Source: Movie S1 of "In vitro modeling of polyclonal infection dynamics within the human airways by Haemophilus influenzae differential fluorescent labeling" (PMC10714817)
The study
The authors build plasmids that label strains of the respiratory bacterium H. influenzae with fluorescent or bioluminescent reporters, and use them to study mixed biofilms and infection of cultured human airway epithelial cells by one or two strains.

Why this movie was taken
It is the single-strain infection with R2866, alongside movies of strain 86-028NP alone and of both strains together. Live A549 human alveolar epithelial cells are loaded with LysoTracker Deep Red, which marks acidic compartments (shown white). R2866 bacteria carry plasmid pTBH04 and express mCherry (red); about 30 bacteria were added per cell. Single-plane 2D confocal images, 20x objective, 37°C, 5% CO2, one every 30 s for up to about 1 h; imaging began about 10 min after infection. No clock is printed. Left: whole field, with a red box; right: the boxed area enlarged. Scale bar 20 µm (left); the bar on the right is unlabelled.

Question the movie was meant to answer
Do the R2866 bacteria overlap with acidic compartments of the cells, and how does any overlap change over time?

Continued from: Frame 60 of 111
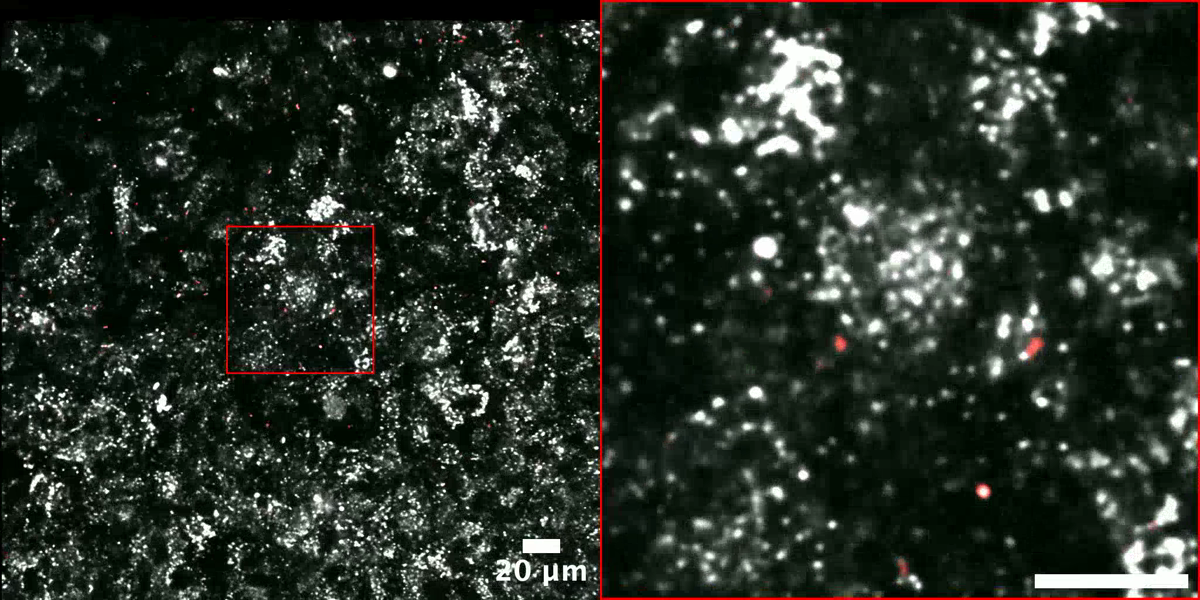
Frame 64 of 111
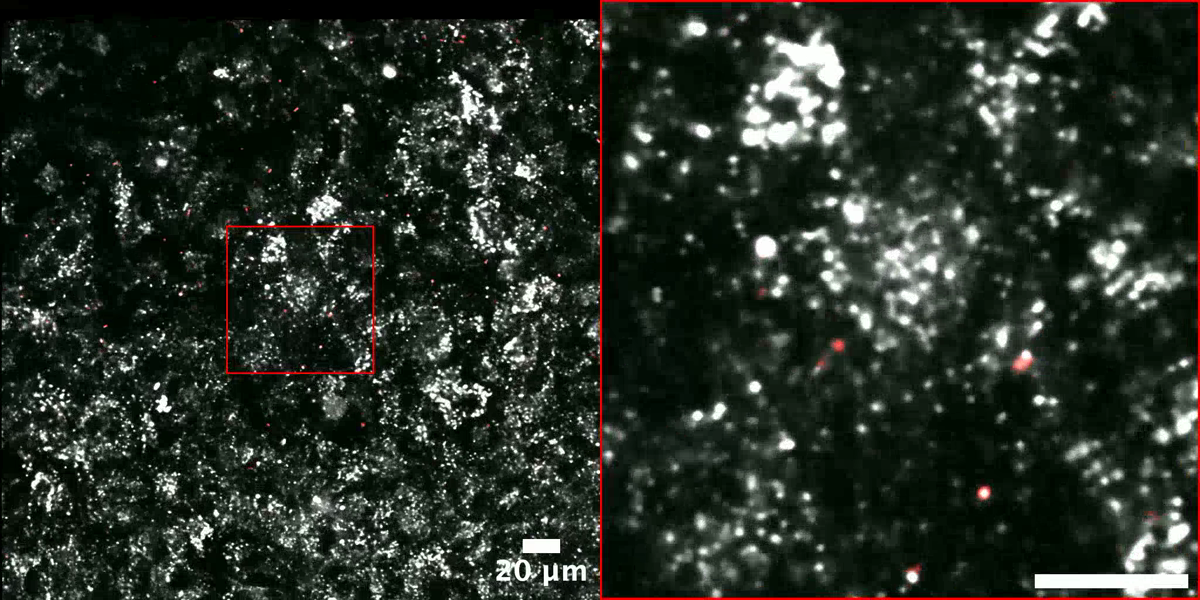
R2866 in the vesicle-poor area keeps its place in every frame to about 41.5 minutes after infection, with almost no displacement, which supports stable attachment. Its pale centre and mCherry rim also persist, but they add little to the case for an acidified vacuole: the bacterium's mCherry stays equally bright throughout, and bright mCherry is probably enough to produce that look.

Other bacteria show how true overlap can also mislead. Below the large vesicle left of the central cluster, a bright acidic punctum sits over a faint, stationary bacterium for one frame, then is off it within 30 s, as expected for a passing lysosome. Here the mCherry is weak, so the LysoTracker signal is surely the host's. Near the large compartments, the rod shifts 2 to 3 µm and reorients, while an acidic vesicle first seen at its lower end is replaced by, or moves to become, one at its upper end. The lowest bacterium shrinks to a weak mCherry cap on a bright vesicle, a closer contact but perhaps partly out of plane. The resident below the cluster and its faint neighbour still lack LysoTracker.

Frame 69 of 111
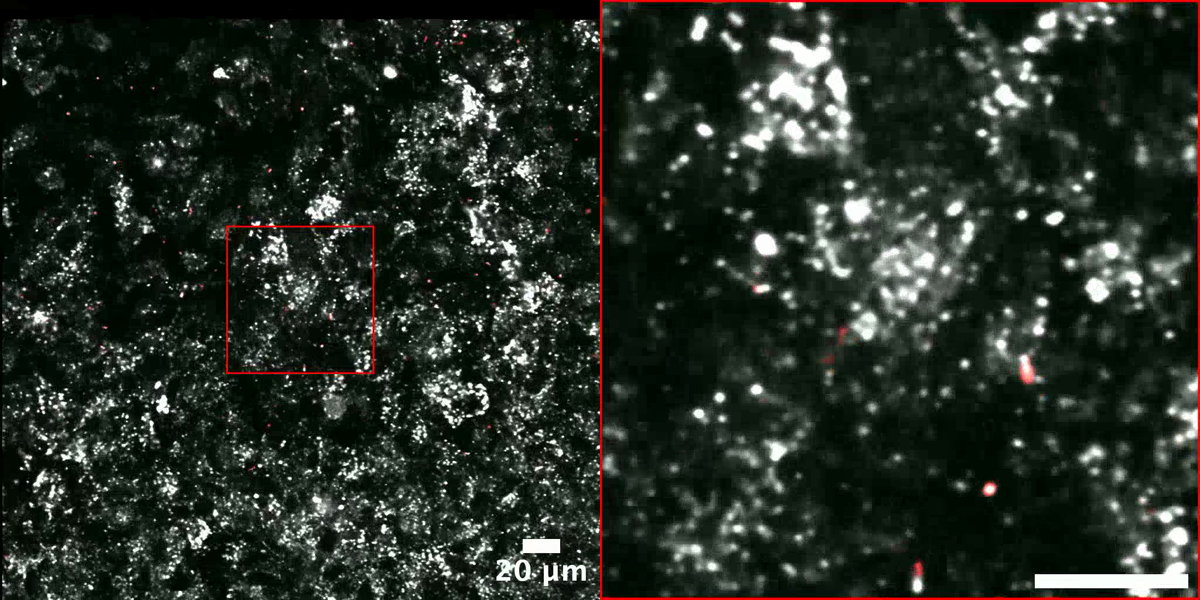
R2866 in the vesicle-poor area stays where it landed to about 44 minutes after infection, shifting by no more than about a micrometre, so it behaves as an attached cell. Its pale centre moves exactly with it, as expected whether the signal lies within the bacterium, in a tight vacuole or is its own bright mCherry showing through; the last is the simplest reading. The retained mCherry gives no sign of bacterial breakdown, although mCherry tolerates acid well.

Near the large compartments, the rod pivots upright while an acidic vesicle stays at its upper end throughout. In the last minute the pale signal extends partway along the rod, but earlier overlaps there reversed and the rod is also brighter, so this is still probably docking.

The resident below the central cluster, previously free of LysoTracker, may carry a weak trace of it for about a minute as it and its neighbour shift slightly toward the cluster. Both then dim, leaving the overlap uncertain. The lowest bacterium reappears as a rod end-on to its vesicle, so its earlier shrinkage was probably tilt or depth rather than engulfment.

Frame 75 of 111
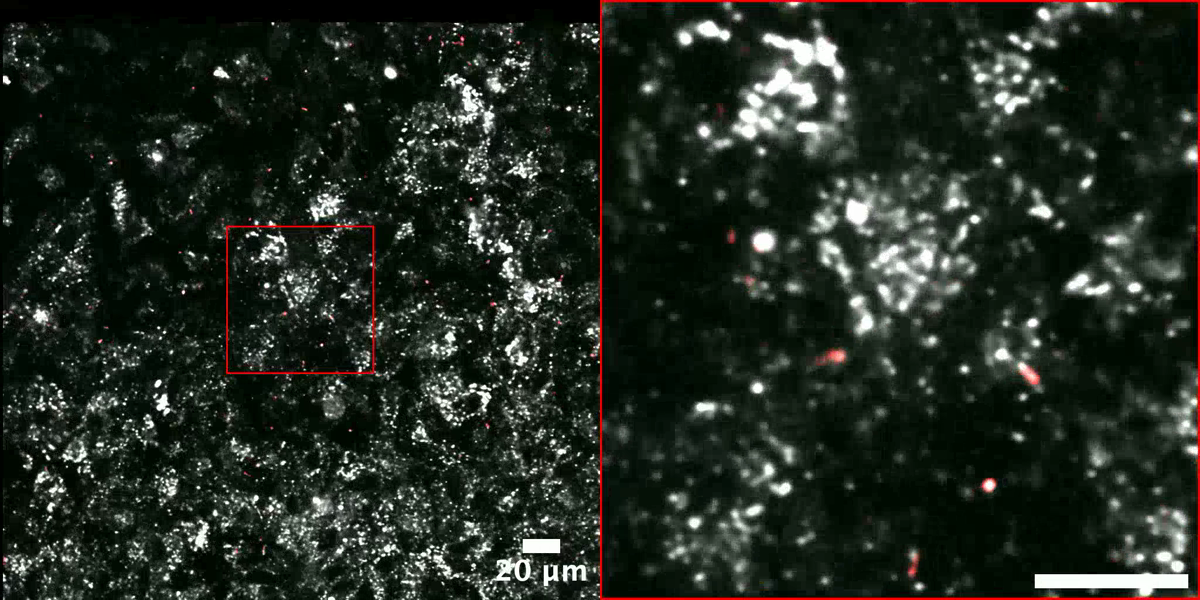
R2866 below the central cluster now looks like two bacteria brought together outside the acidic pathway. The resident and its faint neighbour, about 4 µm apart at first, converge within 1.5 minutes and then form one bright mCherry body, with a fainter tail by about 47 minutes after infection. They could share a vacuole or be adjoining cells at the surface; one tilting chain would look similar. No strong LysoTracker accompanies them, so the earlier trace was probably not the start of acidification.

Other pairings prove reversible. The lowest bacterium loses its bright vesicle within 30 s around the midpoint and keeps only weak signal, which weakens the case for a durable tether, although the vesicle may have left the plane. Near the large compartments, an acidic vesicle stays at the upper end of the rod, about 3 to 4 µm long, as it tilts, a docked contact; the pale streak along the rod itself is more likely its bright mCherry. Beside the large vesicle left of the cluster, a bacterium outlasts the fading of a small acidic vesicle it touched.

The bacterium in the vesicle-poor area holds its place and look, which shows firm attachment but not acidification.

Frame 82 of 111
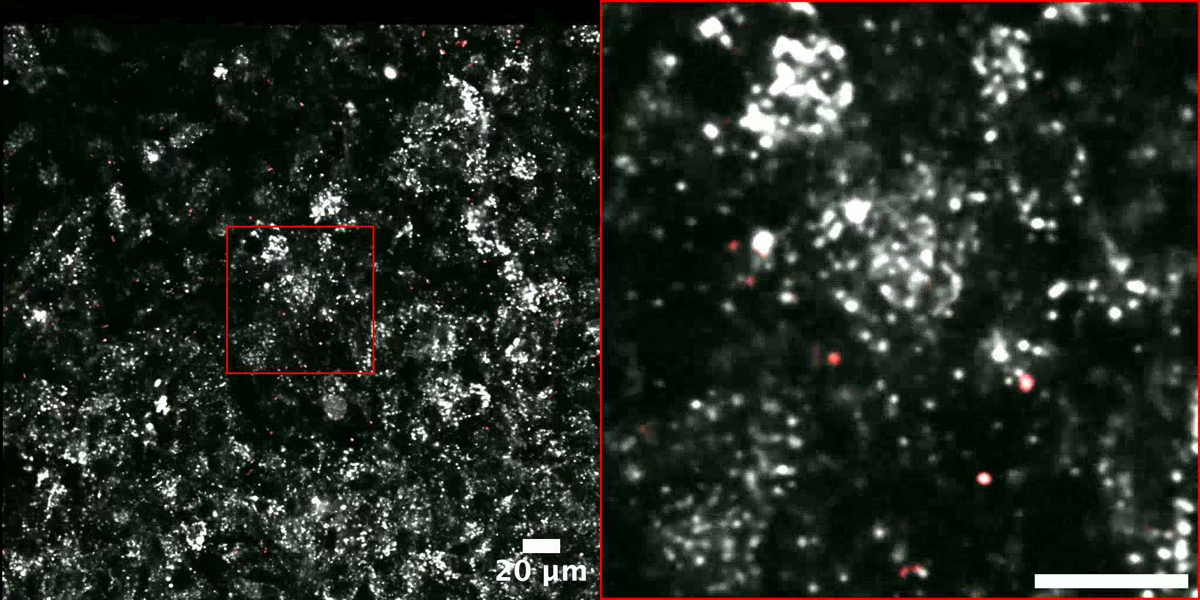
R2866 near the large compartments turns freely while staying next to its acidic neighbours. The rod goes from upright through oblique to nearly horizontal, then by about 50.5 minutes after infection looks compact, probably seen end-on, with a small acidic vesicle still beside it. A pale core runs along the rod and turns with it. That rules out a passing lysosome as its source, but it does not show an acidified vacuole: the core fills the brightest part of the bacterium and lies inside an mCherry rim, so it is probably mCherry showing through, with dye in the bacterium or a tight vacuole as less likely causes. Pivoting about a nearly fixed point fits a bacterium held at one pole, on the surface or in a loose vacuole.

The bacterium in the vesicle-poor area stays in place, shifting about a micrometre.

Below the central cluster, the merged body resolves into two neighbouring bacteria within 30 s, weakening the shared-vacuole idea; both still lack LysoTracker. Weak mCherry among the cluster's vesicles lasts about 2.5 minutes, then nearly fades.

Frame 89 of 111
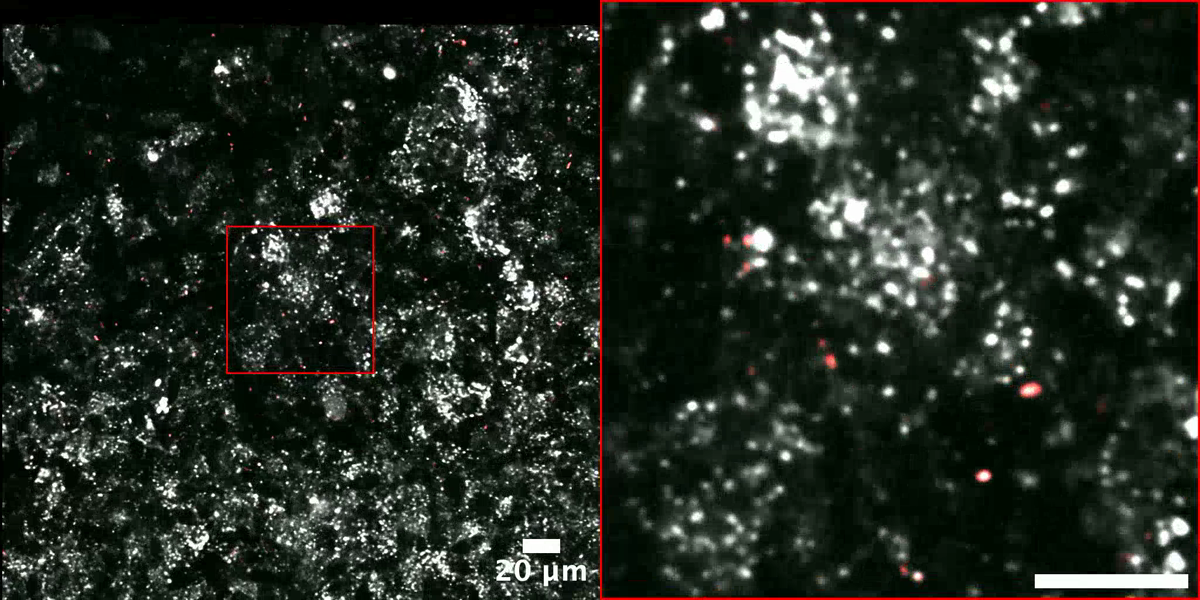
R2866 near the large compartments keeps pivoting while its acidic neighbours come apart. An acidic vesicle lies against the bacterium's upper side for about a minute, then separates from it as the rod turns from upright to nearly horizontal by about 54 minutes after infection. The vesicle's departure while the bacterium stays fits docking, not stable fusion. The rod's own pale core weakens and returns as it tilts, as brightness showing through would when the bacterium moves through the plane. A second mCherry body with some LysoTracker appears beside it and is gone within 30 s, perhaps a passing bacterium. The neighbouring acidic cluster meanwhile loosens into separate puncta.

The bacterium in the vesicle-poor area barely moves, now about 16 minutes after its pale centre became clear, and remains best read as firmly attached.

Beside the large vesicle left of the central cluster, mCherry abuts the vesicle for the last minute without merging. The pair below the cluster still lacks strong LysoTracker, while the lowest bacterium again has an acidic vesicle beside it.

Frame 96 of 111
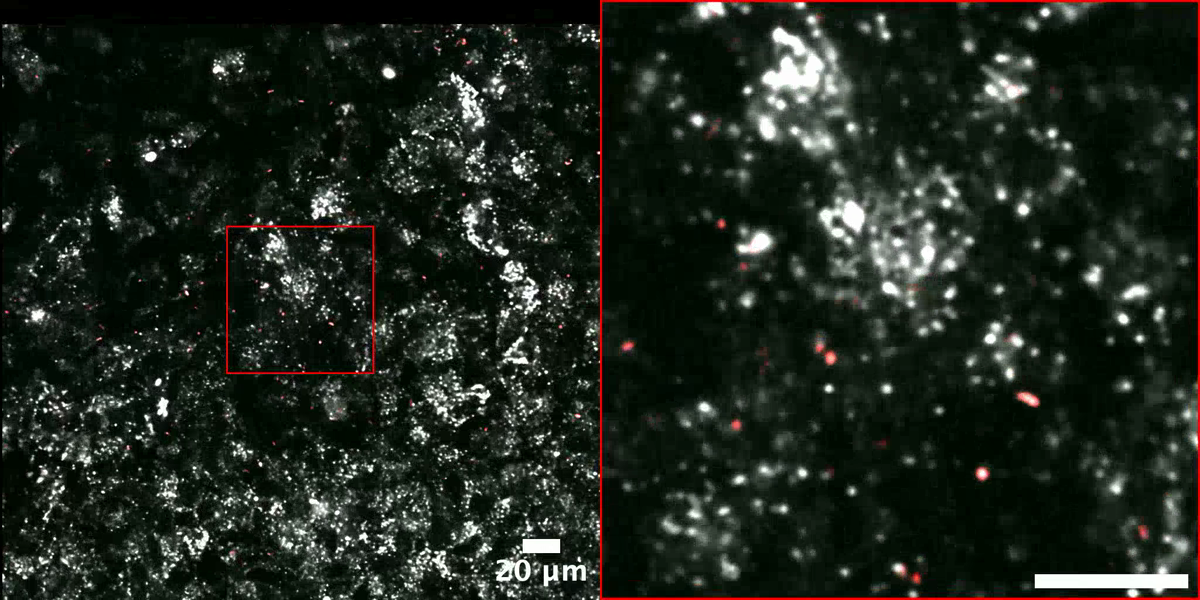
R2866 near the large compartments is still tethered yet free to turn. The rod swings from nearly horizontal to upright and back to oblique within about three minutes while its centre shifts only a micrometre or two, which fits attachment at one point or a loose vacuole. Its pale core turns with it, as it must if the bacterium's own bright mCherry produces it, so the core does not add to the case for acidification. The bacterium in the vesicle-poor area is almost still to about 57.5 minutes after infection and keeps the same look.

Other contacts turn over quickly. At the large vesicle left of the central cluster, mCherry appears on both sides midway, then is largely gone within 30 s to a minute while the vesicle stays bright, so this was docking without lasting fusion. The fainter bacterium of the pair below the cluster gains LysoTracker for about a minute, then mostly loses it, probably to a passing vesicle; its partner stays free. At the upper right cluster, a bacterium brightens briefly and fades.

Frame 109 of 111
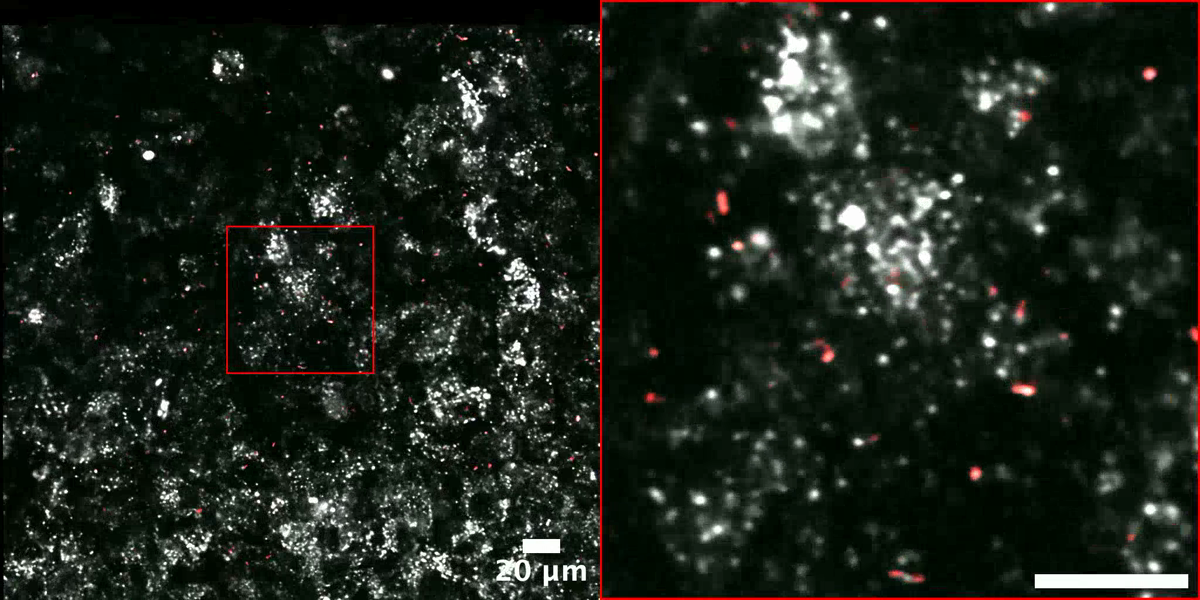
R2866 keeps accumulating on the layer, but lasting overlap with acidic compartments stays rare. Across the field outside the enlarged area, detectable bacteria rise from about 40 to about 55 between 57.5 and 64 minutes after infection, consistent with continued settling and attachment. The focal plane probably also moved toward the bacteria, because host LysoTracker dims by roughly a tenth and blurs over the same minutes. Newly visible bacteria in LysoTracker-poor areas, including a rod and a round one, also have pale centres when their mCherry is bright, which again points to mCherry showing through rather than to acid. The turning rod keeps its core, while the centre in the vesicle-poor area's bacterium thins as its peak mCherry falls.

The bacterium at the upper right cluster returns and stays at the cluster's edge for over five minutes. Weak mCherry also persists at the central cluster's lower edge. The pair below draws together again without strong LysoTracker, while the lowest bacterium loses its acidic vesicle, further evidence that contact need not lead to fusion.

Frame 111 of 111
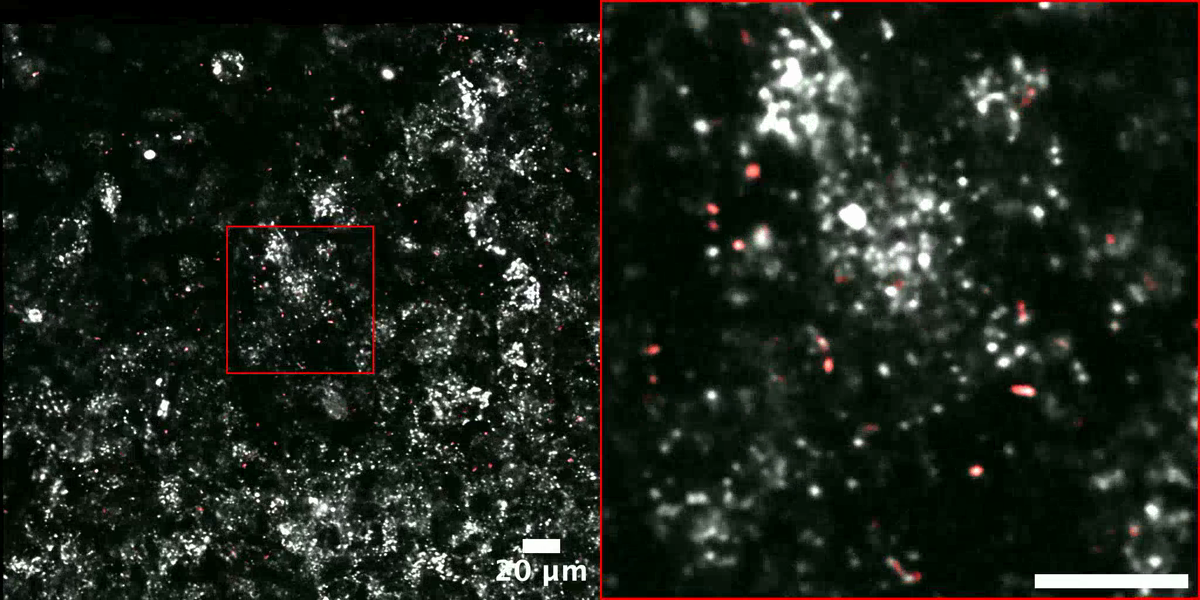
R2866 ends the movie, at about 65 minutes after infection, more numerous but mostly beside acidic compartments rather than clearly inside them. Roughly six times as many bacteria are detectable across the field as at the start. The turning rod near the large compartments and the long-attached bacterium in the vesicle-poor area keep their places and pale cores. Left of the central cluster, a rod gives way within 30 s to a round bacterium about 4 µm away, which lies a further 3 µm on in the last frame: probably an unattached cell tumbling and drifting, or new arrivals. It too has a paler centre with no acidic vesicle nearby, so such cores do not mark acidified vacuoles.

Below the cluster, the pair separates slightly and the upper bacterium gains weak LysoTracker in the last frame, too late to tell acidification from a passing vesicle. At the upper right cluster, a bacterium stays against acidic vesicles that curl into a strand, without merging.

Host acidic compartments still regroup, so traffic in the pathway continues. The movie shows repeated contact and brief overlaps, but no lasting overlap that can be told apart from bright mCherry and no clear layer-wide rise in acidic residence; entry itself remains unproven in a single plane.

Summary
A549 cells keep acidic endosomes and lysosomes moving, regrouping and exchanging neighbours while R2866 settles among them. At about 10 minutes after infection, few bacteria lie in the plane, beside or apart from acidic vesicles. From 15 to 36 minutes, several hold their places, and one near the large compartments meets a succession of vesicles that separate from it again. Its closest overlap, from about 34.5 to 36.5 minutes, also reverses. At about 37 minutes a bacterium arrives in the vesicle-poor area, moves a few micrometres, then stays put to the end, so it probably adhered. The rod near the large compartments keeps pivoting beside its vesicles. The resident below the central cluster stays mostly free of LysoTracker. Detectable bacteria across the field rise steadily, roughly sixfold, through LysoTracker's rises and falls, so settling and attachment are likely real even though focus contributes. Most bacteria still lie beside acidic compartments. Bacterial vacuoles touching lysosomes, or bacteria on the surface above moving vesicles, could both explain this.

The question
The movie answers partly. R2866 meets acidic compartments often, but the contacts are mostly side by side or reversible. Frame 1 shows no clear overlap. Frame 30 shows mCherry bordering a bright vesicle, which then separates; frames 50–54 show a vesicle over the rod, back at its end by frame 55. Two bacteria carry lasting pale centres, in the vesicle-poor area from about frame 57 and along the rod later on. These are not good evidence of acidity, because paleness rises with mCherry brightness wherever a bacterium lies, so mCherry probably shows through in the LysoTracker channel. Frame 111 shows more bacteria but no clear layer-wide rise in acidic residence. This would fit a report that internalized nontypeable H. influenzae in BEAS-2B cells lay in early endosomes and avoided LysoTracker compartments [PMC4647820], but one optical plane cannot show whether R2866 is inside at all.

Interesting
First, bright R2866 cells have pale centres even with no acidic vesicle nearby. In the mixed-infection movie the brightest mCherry bacteria show them too, while equally bright bacteria of the other strain do not. Spill-over of mCherry is the likely cause; dye entering R2866 is possible. Confidence in the pattern is high, in the cause moderate. Separate channels, mCherry bacteria without dye, unlabelled R2866 with dye, and bafilomycin would settle it.

Second, the rod near the large compartments repeatedly pivots, by up to about a right angle in a minute, while its centre shifts little, especially in frames 42–96. It may be loosely held in a vacuole or at one adhesion point. Confidence is high for pivoting, low for cause. Z-stacks with membrane or LAMP1 markers, outside-only antibody staining, and nocodazole could test this.

Third, LysoTracker across the field falls by about a quarter, mostly after frame 90. It also dips and recovers earlier, so simple bleaching does not explain it. In the enlarged area the dips tend to coincide with more bacteria in view, and the late fall comes with blurring of the vesicles, so a shifting focal plane is likely; infection could also raise lysosomal pH or disperse lysosomes. Confidence in an infection effect is low. Uninfected cells under identical illumination, z-stacks and ratiometric pH probes would test it.

